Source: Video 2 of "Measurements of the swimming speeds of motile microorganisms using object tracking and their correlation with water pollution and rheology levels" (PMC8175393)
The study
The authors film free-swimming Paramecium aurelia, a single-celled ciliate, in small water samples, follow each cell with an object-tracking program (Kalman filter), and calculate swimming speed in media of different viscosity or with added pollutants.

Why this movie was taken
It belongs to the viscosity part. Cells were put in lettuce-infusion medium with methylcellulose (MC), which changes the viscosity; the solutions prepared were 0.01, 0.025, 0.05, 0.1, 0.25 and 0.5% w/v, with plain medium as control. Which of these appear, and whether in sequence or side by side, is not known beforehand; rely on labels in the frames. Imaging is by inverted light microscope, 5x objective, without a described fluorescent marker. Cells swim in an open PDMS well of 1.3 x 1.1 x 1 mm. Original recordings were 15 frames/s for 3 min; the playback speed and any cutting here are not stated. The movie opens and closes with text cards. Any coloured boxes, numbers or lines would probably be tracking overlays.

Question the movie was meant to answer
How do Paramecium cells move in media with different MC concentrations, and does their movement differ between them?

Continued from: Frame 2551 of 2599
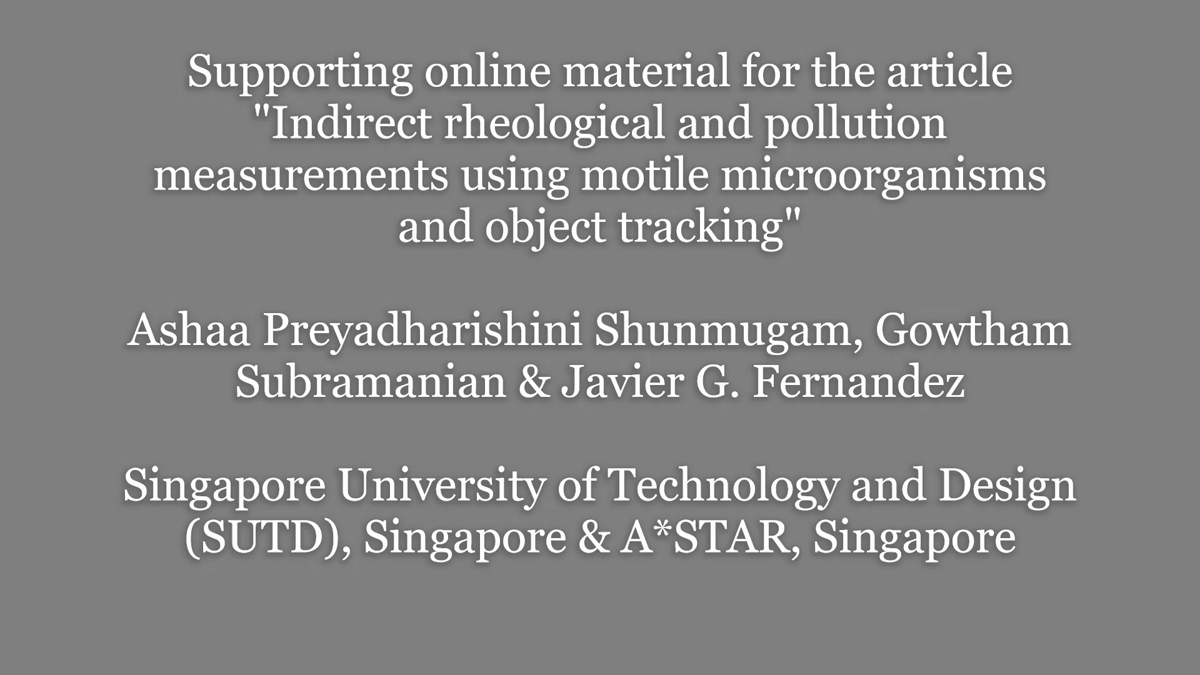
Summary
Paramecium swims by beating thousands of cilia. At its scale inertia is negligible, so speed is set where ciliary thrust balances viscous drag; membrane voltage and calcium adjust beat direction and therefore steering. Methylcellulose loads both cilia and body. The movie shows four separate recordings, joined by cuts. In 0.01% (frames 91–691), two cells of about 70 to 75 µm crossed the well, turned sharply and lingered at walls; one probably backed and pivoted at a wall (411–421) and tumbled there, the other pivoted after touching debris (571–601). In 0.05% (697–1303), one cell swam clockwise loops about 200 µm across, at about 190 movie frames per lap, the second lap centred some 200 µm from the first. In 0.1% (1309–1903), one cell pivoted repeatedly, spent about 125 frames nearly end-on, made a short excursion and came back close to the same line without turning round. In 0.5% (1909–2527), two probable cells crept: each shifted only about 20–25 µm over some 320 frames and again about 20 µm over the next 270, while the corner cell rotated slowly and the other reached a debris patch without visible reaction. Individual cilia were never resolved, so changes in their beating are inferred from body movement.

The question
Partly. Movement differs clearly between recordings: steady runs covered about 6 µm per movie frame in 0.01% (616–691) and 4 µm in 0.05% (1076–1301), against only about 0.07 µm in 0.5% (1909–2497), some fiftyfold less than in 0.05% at equal playback. Slow translation and slow turning in two cells fit high drag. The 0.1% cell's best run, about 1.5 µm per frame (1636–1666), falls between, but it gained little ground mainly by reorienting, so it does not establish a graded slowing. No plain-medium control appears, playback is unstated, depth is hidden, and only one or two different-sized cells represent each load. The movie illustrates a viscosity effect without measuring its scaling.

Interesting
First, the 0.05% cell kept the same lap time while its loop moved about 200 µm and its speed changed. This could reflect hydrodynamic interaction with the floor or fluid surface, or a lasting ciliary asymmetry. The circling is clear, the cause uncertain. Imaging depth, and following the same cell near and far from surfaces, would separate these.

Second, the 0.1% cell moved out and back along its own axis without turning round (1626–1776), so one leg was swum backward, probably by calcium-driven reversal; it finally turned beside debris. Mild depolarization could cause the whirling, and contact could trigger either. Confidence in backing is moderate, in its cause low, because front and rear were not distinguishable. High-speed imaging of ciliary direction, debris-free medium and mutants lacking the ciliary calcium current, such as pawn (PMC4588038), would test this.

Third, the corner cell in 0.5% changed from an oval to a notched profile (2227–2497), possibly exposing its oral groove during a slow roll. If roll and advance slow together, the helical gait is preserved under load. Confidence is low to moderate; bending or tilt could look similar. Measuring roll, pitch and beat frequency in the same cells across viscosities would decide.

